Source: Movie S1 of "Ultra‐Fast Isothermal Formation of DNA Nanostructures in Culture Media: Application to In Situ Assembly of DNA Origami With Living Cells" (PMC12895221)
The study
The authors mix synthetic DNA strands directly in mammalian cell culture media held at 37°C, with no heating and cooling cycle, and test whether the programmed structures form, with and without living cells.

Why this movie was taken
It belongs to the cell-free tests of designs that use no long scaffold strand. Five short DNA strands (500 nM each in the matching figure experiment) were mixed in DMEM culture medium and left overnight at 37°C. They are designed to pair into a small double-crossover tile whose sticky ends let tiles join into nanotubes; the sticky ends were lengthened from an earlier design to favour assembly at 37°C. One strand carries the dye Cy3, so bright signal reports labelled DNA. No cells are present. This is a single-panel, greyscale, real-time fluorescence video of the sample in solution, not stuck to the glass. The printed clock runs from 0.00 to 6.93 s over 100 frames (about 0.07 s apart). Scale bar 10 µm.

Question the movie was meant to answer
After overnight incubation in culture medium, what form does the labelled DNA take, and how does it behave in solution?

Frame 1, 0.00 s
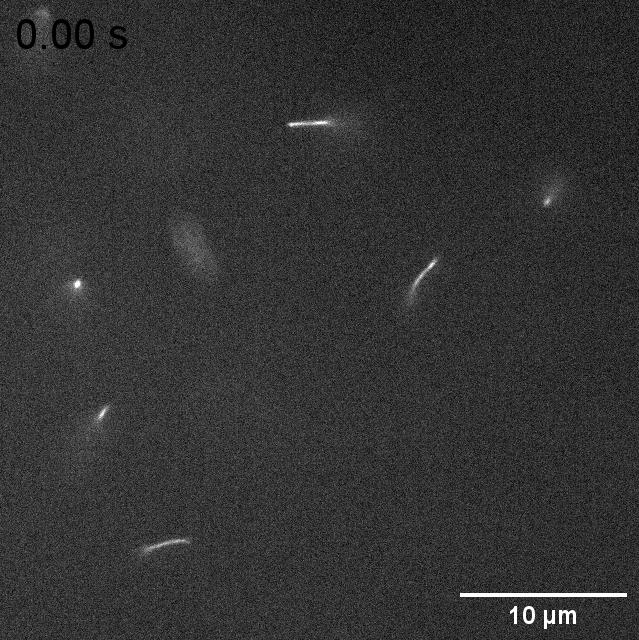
Five DNA strands base-pair into a double-crossover tile, two parallel helices linked by strand crossovers, and single-stranded sticky ends let tiles bind one another into a lattice that closes into a tube. Each tile-tile bond is weak and reversible, so growth depends on several sticky ends pairing at once. DMEM at 37°C is demanding because such tiles are usually cooled slowly from high heat with millimolar magnesium. Sodium can do the charge screening instead: a similar five-strand tile grows tubes in 100 mM NaCl at 17-27°C, but its sticky ends separate near 40°C (PMC12120994). The longer sticky ends here therefore probably add the stability needed at 37°C, while the salt of the medium screens the DNA. The movie asks what the Cy3-labelled DNA has become overnight and how it moves when free.

The DNA is already organised into sparse, separate filaments, several with about 2.5 to 3.5 µm in view, far longer than a tile of roughly 10-15 nm, so each must contain at least hundreds of tiles. Their slender, smooth outlines, one nearly straight and two gently bowed, fit semiflexible nanotubes better than shapeless aggregates, although the hollow wall is far below optical resolution. Several filaments fade from sharp to hazy along their length, so they tilt through the focal plane, as expected in free solution. The compact bright spot could be a tube seen end-on, a short tube or a clump; motion may tell.

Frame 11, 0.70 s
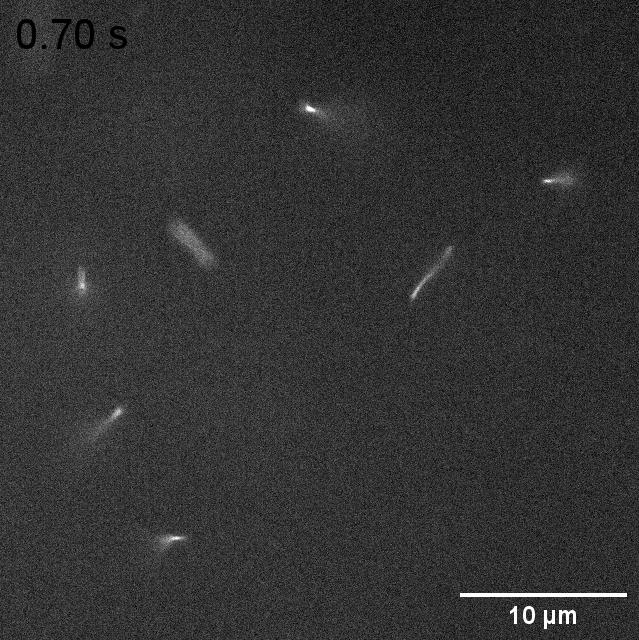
The filaments are rocking, tilting and flexing under thermal motion, each rotating in its own way, while most of their centres shift a few tenths of a micrometre in a shared direction. A weak drift of the fluid therefore carries them as they diffuse, and none looks fixed to the glass. The filament at top pivots out of the focal plane: its sharp part shrinks from about 2.5 to 0.9 µm while its hazy tail keeps the whole near 4 µm, so it tilts rather than loses tiles.

The right-hand filament swings by more than 50°, but the top and central ones turn only about 5-10°. Simple theory for a thin rod 4-5 µm long in water predicts some 30-45° in 0.7 s, so drag on the longer tubes seems higher than in open water, perhaps because glass is near or the sample is more viscous; a single interval cannot settle this.

The compact spot opens into a short rod, so it was a tube seen nearly end-on, not a clump. The central filament levels into focus, showing about 3.8 µm, passes through a shallow S-shape, reverses its bow and nearly straightens. Such reversible bending without a break suggests a continuous, elastic tile lattice; in other work, tile tubes have a persistence length near 20 µm (PMC5645730). No joining or breaking is visible.

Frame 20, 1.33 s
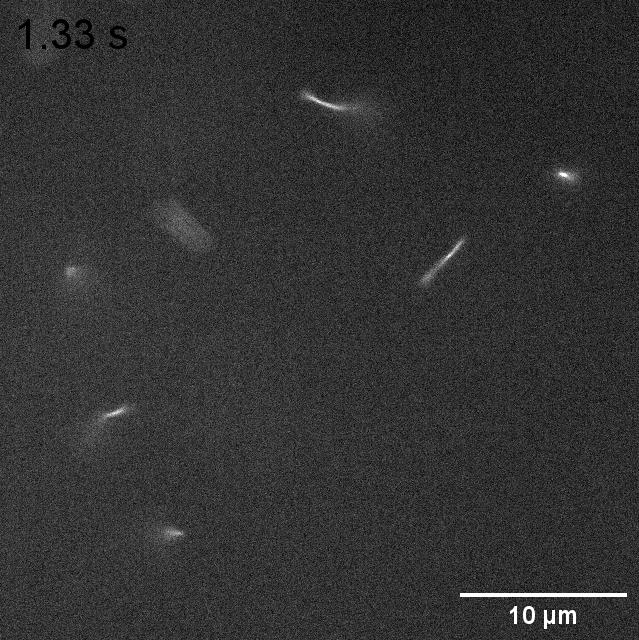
The DNA tubes keep reorienting and flexing as free, intact polymers while drifting together by up to about 1 µm. The top tube levels again from a bright tip to about 2.6 µm of sharp, bowed filament with a hazy far end, confirming that its earlier shortening was tilt. The right-hand tube does the reverse, condensing to a bright spot as if turning nearly end-on, while the short left-hand rod fades, probably by tilting and moving out of focus.

The central tube passes through straight, S-shaped and bowed forms within tenths of a second, yet keeps a projected length near 4 µm. The lower-left tube comes into view over most of its length, curved first one way at about 0.85 s and then sharply the other way by 1.26 s, without visibly breaking. A bend that changes side this quickly fits thermal bending of a continuous lattice whose many sticky-end joints hold at once.

The lowest tube stays short and bright with a haze at one end, so it is probably tilted steeply too. No tube visibly joins another or splits.

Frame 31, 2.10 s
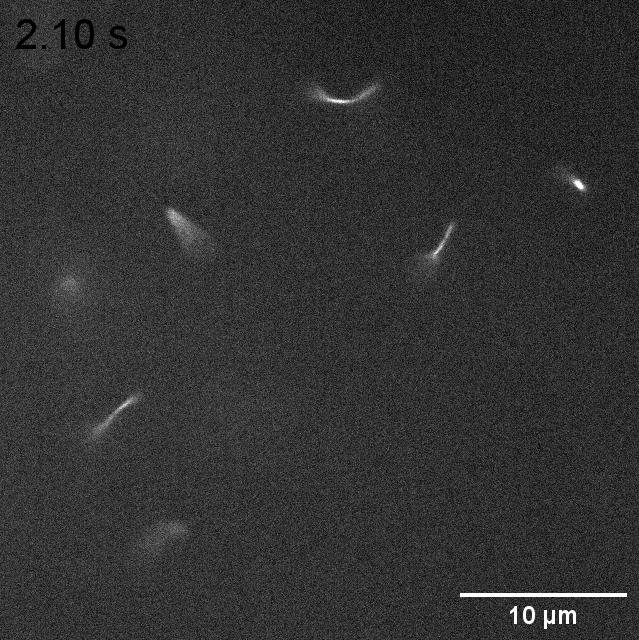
The tubes keep bending and tilting under thermal forces, and their curvature comes and goes without visible damage. The top tube holds a bow with a hazy far end until about 1.8 s, then that end rises into focus and the whole tube shows a smooth U about 5 µm along its contour, its ends turned by very roughly 70°. Such a bend costs about one unit of thermal energy (kT) if the persistence length is near 6 µm and about three if it is the roughly 20 µm measured for other tile tubes (PMC5645730), so it is within thermal reach but would be uncommon in a stiff tube.

The lower-left tube straightens from its arch by about 1.5 s, passes through a shallow S near 1.96 s and is nearly straight again by 2.10 s, about 4.5 µm long, so its sharp bend was elastic rather than a permanent kink.

The central tube keeps its upper half sharp while its lower half blurs into a haze still joined to it, probably bending out of the focal plane rather than breaking. The right-hand tube stays compact and bright, as expected if many Cy3 dyes overlap in projection. The lowest tube blurs along its whole length, as if moving bodily out of focus.

Centres move in mixed directions here, so over this interval diffusion hides the weak drift.

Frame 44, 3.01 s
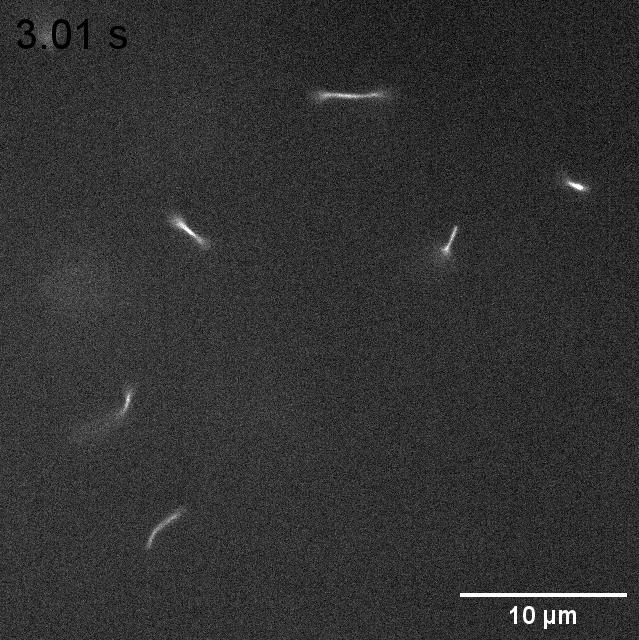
The tubes go on bending, rocking and recovering, driven by thermal collisions and resisted by the elastic tile lattice and the drag of the medium. The top tube gradually loses its U and ends nearly straight at about 5 µm, matching the contour estimated when it was bent, so the large bend cost no visible length. The lower-left tube bends, straightens and bends again within about 0.3 s, then curves the opposite way by 2.8-3.0 s with a long hazy arm. A stiff polymer this long should relax within about 0.1 s or less in water, so these tenths of a second also suit a somewhat larger drag.

The right-hand structure opens from its spot at about 2.5 s and shows an unexpected form: a filament about 2.7 µm long, thin over most of its length, with roughly 70% of its light in the half nearer one end, where a short side arm sticks out. It then closes to a compact shape. It is therefore not a plain tube seen end-on; two tubes lying side by side or a split, doubled end are both possible.

Two hazy tubes enter focus. The upper-left one shows about 3.5 µm after its sharper end switches, as a rod rocking through the plane would do, and the lowest curls into a hook that partly opens. The central tube's haze stays with its sharp half, so it is probably still one bent or tilted tube. No joining or breakage is visible.

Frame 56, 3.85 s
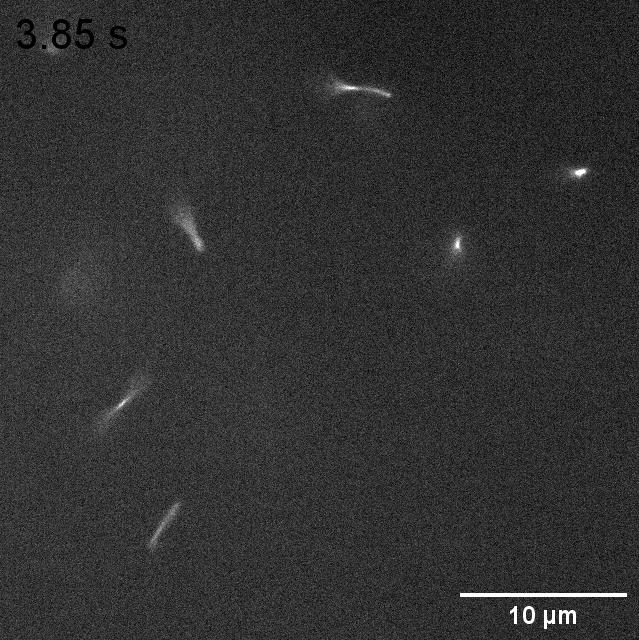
The tubes keep sampling new orientations and shapes as thermal collisions compete with their bending stiffness, and they remain separate. The top tube, straight at 3.01 s, bows the opposite way from its earlier U by about 3.3 s and then flattens, so its curvature has no fixed side. The lower-left tube unbends: its bright tip and hazy trailing arm become an almost straight filament of about 4.6 µm, sharp at mid-length and blurred at both ends, as a tilted rod crossing the focal plane would look. The lowest tube straightens, arches again by about 3.4 s, then relaxes, so these bends last only tenths of a second.

The right-hand structure opens again to about 2.7 µm, swings and shrinks, and the short side arm reappears near its brighter end at 3.57 and 3.71 s. Seeing the arm at the same place about a second later makes a momentary flick unlikely. Its total light is nevertheless similar to that of a single tube, so it carries no great excess of DNA; a short piece lying along or branching from one end fits.

The central tube's sharp half gradually shortens to a spot with haze, probably by tilting, since its summed light hardly changes; this leaves open whether it also has a kink. The far-left haze briefly tightens and blurs again, consistent with a structure still present outside focus.

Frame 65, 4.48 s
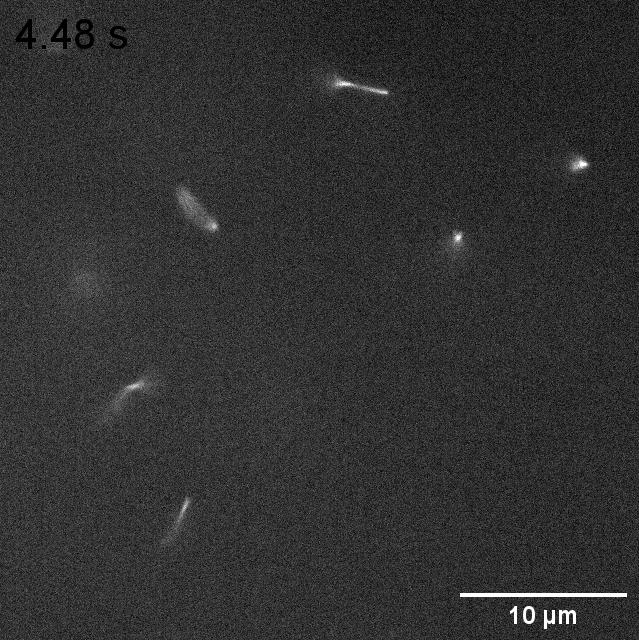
The tubes keep flexing as whole, separate polymers, and the lowest one now shows that its curvature has no fixed side. It bows one way at about 3.9-4.0 s, the opposite way by 4.2 s, then straightens and tips one end out of focus. A permanently curved or kinked tube should not so readily reverse within 0.3 s in a flat view, though rolling about its axis could mimic this; thermal bending of a nearly straight lattice is likelier.

The lower-left tube, just above it, bends near its upper end as its sharp zone moves that way, so its tilt and shape change together. The upper-left tube swings by roughly 15-20°, keeps more than 3 µm in view and drifts out of focus, which explains its broad outline.

The central and right-hand structures stay compact apart from brief elongation. A rod of 4 µm free in water should usually turn away within about a second, but the better-seen tubes here typically turn only about 10° in 0.7 s. If all of them feel this extra drag, a steep tube can stay steep for a second or more without being held by anything.

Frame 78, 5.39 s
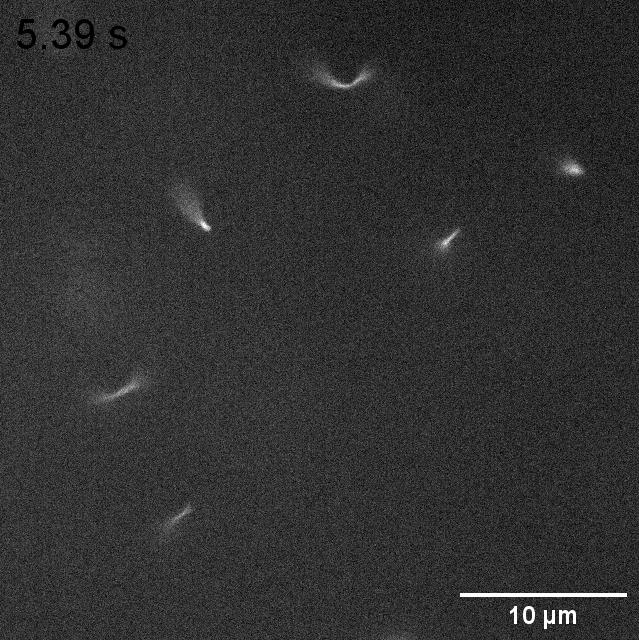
The tubes keep storing and releasing thermal energy as bends. The top tube stays nearly straight until about 4.6 s, bows slightly, then reaches a U by 5.1 s and holds it, with both ends blurring out of focus by 5.39 s. Its ends turn by very roughly 70° over 4 to 5 µm, as in its earlier U. The same tube was straight, and bowed the other way, in between, so repeated thermal bending is likelier than damage, although a tube as stiff as others have measured would do this only occasionally.

The right-hand structure changes too: from about 4.7 s its bright spot spreads into a dimmer patch just over 1 µm across, and by 5.4 s it has tightened again. Its total light stays nearly constant while its peak falls by half or more, so it slips out of the focal plane and returns, without losing dye or DNA. The far-left structure likewise sharpens to a spot at about 4.7 s and fades again.

The central tube stays compact until about 5.25 s, then opens within 0.14 s into a rod of nearly 2 µm, as a steeply tilted tube tipping over would do. The upper-left tube narrows, arches and ends with one sharp tip and a fanning haze, confirming that its breadth came from defocus. The lowest tube swings about 20°. No tubes visibly join or break.

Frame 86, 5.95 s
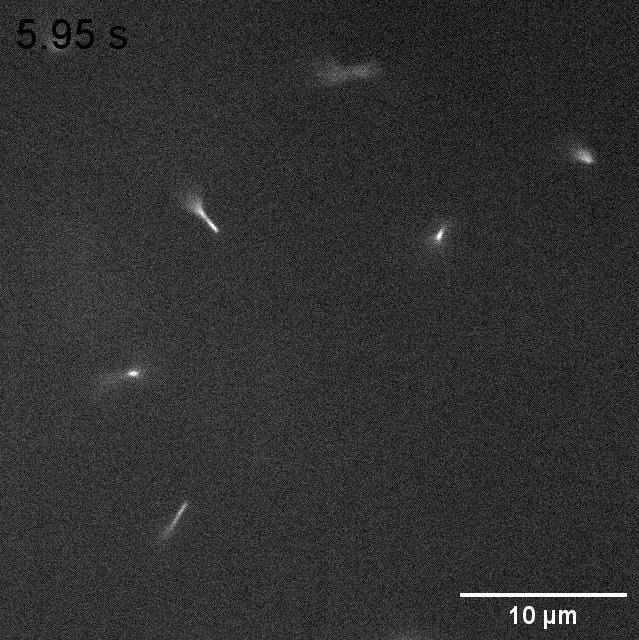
The tubes move in depth as well as rotating and bending, which decides how much of each one is seen. The top tube's sharp U blurs along its whole length by 5.60 s, then flattens into a haze still about 4 µm across. Loss of focus everywhere at once suggests that it moved bodily along the optical axis, so no disassembly is needed. Sideways, however, tubes here shift relative to one another by only about 0.2 µm in 0.2 s, less than the half micrometre expected for a 5 µm rod in water, so this was either an unusually large depth step or included a roll of the bent tube about its own axis.

The upper-left tube levels instead: its sharp tip grows into about 2 µm of straight filament as its hazy fan shortens. The lower-left tube straightens, then within about 0.14 s concentrates into a bright spot with a hazy tail, probably one end bending or tilting along the line of sight. The lowest tube hooks near one end at 5.5 s and is straight again by 5.9 s.

The central tube shrinks back to a near-spot by 5.74 s, so it soon returned to a steep tilt. No joining or breakage is visible.

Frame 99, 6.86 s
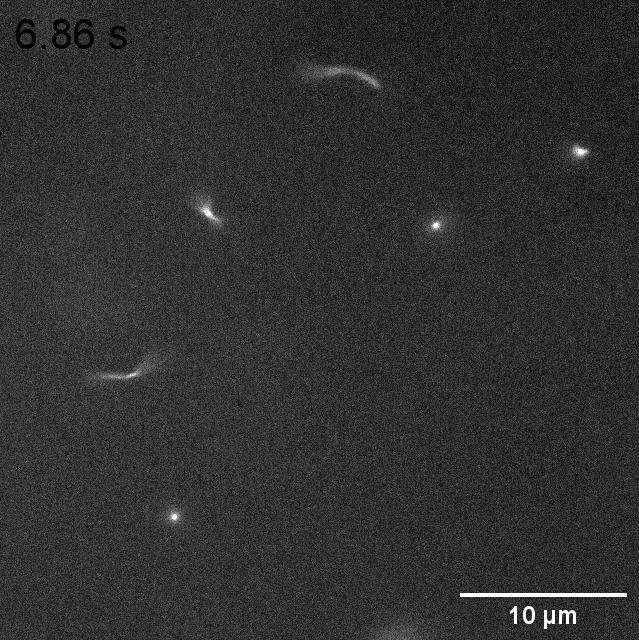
The tubes keep turning and bending in three dimensions, and the lowest one shows directly how a filament becomes a spot. From nearly 3 µm in view it shortens steadily to a compact spot by 6.44 s, then stays compact and finally round, as expected when a rod turns end-on. This supports the same reading for the central spot; the right-hand one is less simple because it opened earlier with a side arm. The upper-left tube also steepens, its sharp part shortening from about 2 to 1.2 µm.

The top tube sharpens again, confirming that its fading was defocus rather than disassembly. Its U flattens, passes through a form sharp only at mid-length, and becomes an arch the opposite way at about 5 µm, as it briefly did near 3.4 s, so its bends are not a fixed curve, although rolling could contribute. The lower-left tube reopens from its spot through a gentle S to a bow of roughly 5 µm, haze included.

A further out-of-focus structure moves into view at the field edge below the lowest tube, the side the shared drift comes from. Across the movie, the Cy3-labelled DNA behaves as separate, semiflexible polymers in medium, with no visible joining or breakage; their growth happened beforehand, and their hollow structure remains unresolved here.

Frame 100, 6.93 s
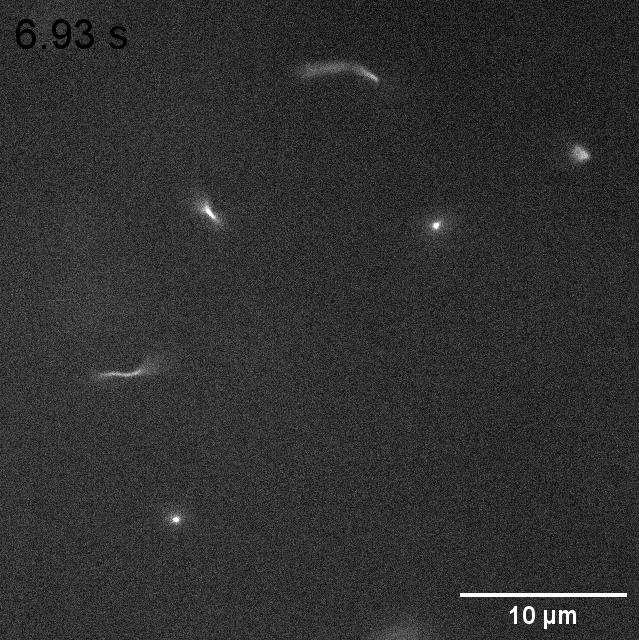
Within one frame interval (0.07 s) the tubes barely move as whole bodies, as expected for micrometre-long polymers slowed by drag, while bends and depth still change visibly. The lower-left tube eases from a simple bow into a shallow S over its sharp part, the kind of short-wavelength bend that relaxes faster than a whole-tube arch. The top tube keeps its arch, with only its bent-down end sharp.

The right-hand structure changes most: its bright spot becomes a dimmer patch about 1.2 µm across. Its peak falls by about 30% while its total light changes by only about 5%, so the labelled DNA is still there and has slipped partly out of the focal plane, as the same structure did reversibly around 4.7 to 5.2 s. Dye loss or disassembly would not keep the total constant. It is probably steeply tilted again, but the side arm seen when it opened means that it is not simply a plain tube viewed end-on. No joining or breakage is visible.

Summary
Short DNA strands pair into double-crossover tiles, and the tiles' sticky ends bind cooperatively into a lattice designed to close into a tube. Growth happened before filming; the movie shows the products moving in medium. At 0.00 s the Cy3-labelled DNA is already sparse, separate filaments, later showing about 3-5 µm in view. Thermal collisions then rotate and bend them against lattice stiffness and fluid drag. The top tube forms a U at 2.10 s, is nearly straight by 3.01 s, bows the opposite way near 3.4 s, forms a U again by 5.1 s, is out of focus by 5.95 s and returns as the opposite arch by 6.86 s. The lower-left tube bends and recovers repeatedly, to both sides. The lowest tube shortens from a filament at 5.95 s to a spot by 6.44 s, as expected when turning end-on. The right-hand structure opens twice, near 2.5-2.8 s and 3.4-3.7 s, as a filament of about 2.7 µm with a short side arm near its brighter end; it blurs around 4.7-5.2 s and recovers. No visible joining or breakage occurs.

A weak shared drift adds to diffusion: from first to last frame all six well-tracked structures shift about 1.8-3.5 µm in the same general direction.

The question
After overnight incubation, the labelled DNA takes the form of discrete, slender, semiflexible filaments a few micrometres long that drift, diffuse, rotate, tilt and bend in solution. The movie answers this clearly for form and motion. The best evidence is the straight and bowed filaments at 0.00 s, the top tube's U at 2.10 s and opposite arch at 6.93 s, and the lowest tube's filament-to-spot change between 5.95 and 6.93 s. It answers only partly whether these are the designed nanotubes: shape and flexibility fit, but a hollow wall and tile arrangement are below optical resolution. It cannot show how assembly proceeded, its yield, or that longer sticky ends were responsible.

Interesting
1. The best-seen tubes have similar lengths (roughly 3-5 µm) and stay separate. A similar five-strand tile in 100 mM NaCl averaged 5.1 µm at 24 h, with lengths spread roughly exponentially (PMC12120994), so the similarity may only reflect about six tubes and limited focus. Confidence is low. Length distributions over hours at several strand concentrations, plus mixing two-colour tubes, would separate growth from end-to-end joining.

2. The top tube makes large, reversible bends. The lattice is probably elastic and its sticky-end joints survive bending. Rough curvature fluctuations suggest persistence lengths from about 6 to several tens of micrometres, depending on the tube, around the roughly 20 µm reported for other tile tubes (PMC5645730), so softening by the medium is not shown. Shape-fluctuation analysis in a thin chamber, in DMEM and in high-magnesium buffer, would test it.

3. The right-hand structure shows a side arm in both openings, about a second apart, yet its total light is like that of one tube. A short tube attached side by side or a split end is likeliest; the attachment was made before filming or out of view. Confidence is moderate that it is not a plain tube. Electron microscopy of the same sample and fast volumetric imaging would decide.

4. The tubes turn and move relative to one another several-fold to about tenfold more slowly than simple theory predicts for thin rods in water (about 10° rather than 30-45° in 0.7 s). Nearby glass, a more viscous sample or an inexact clock could explain it. Tracking small beads in the same chamber would tell.

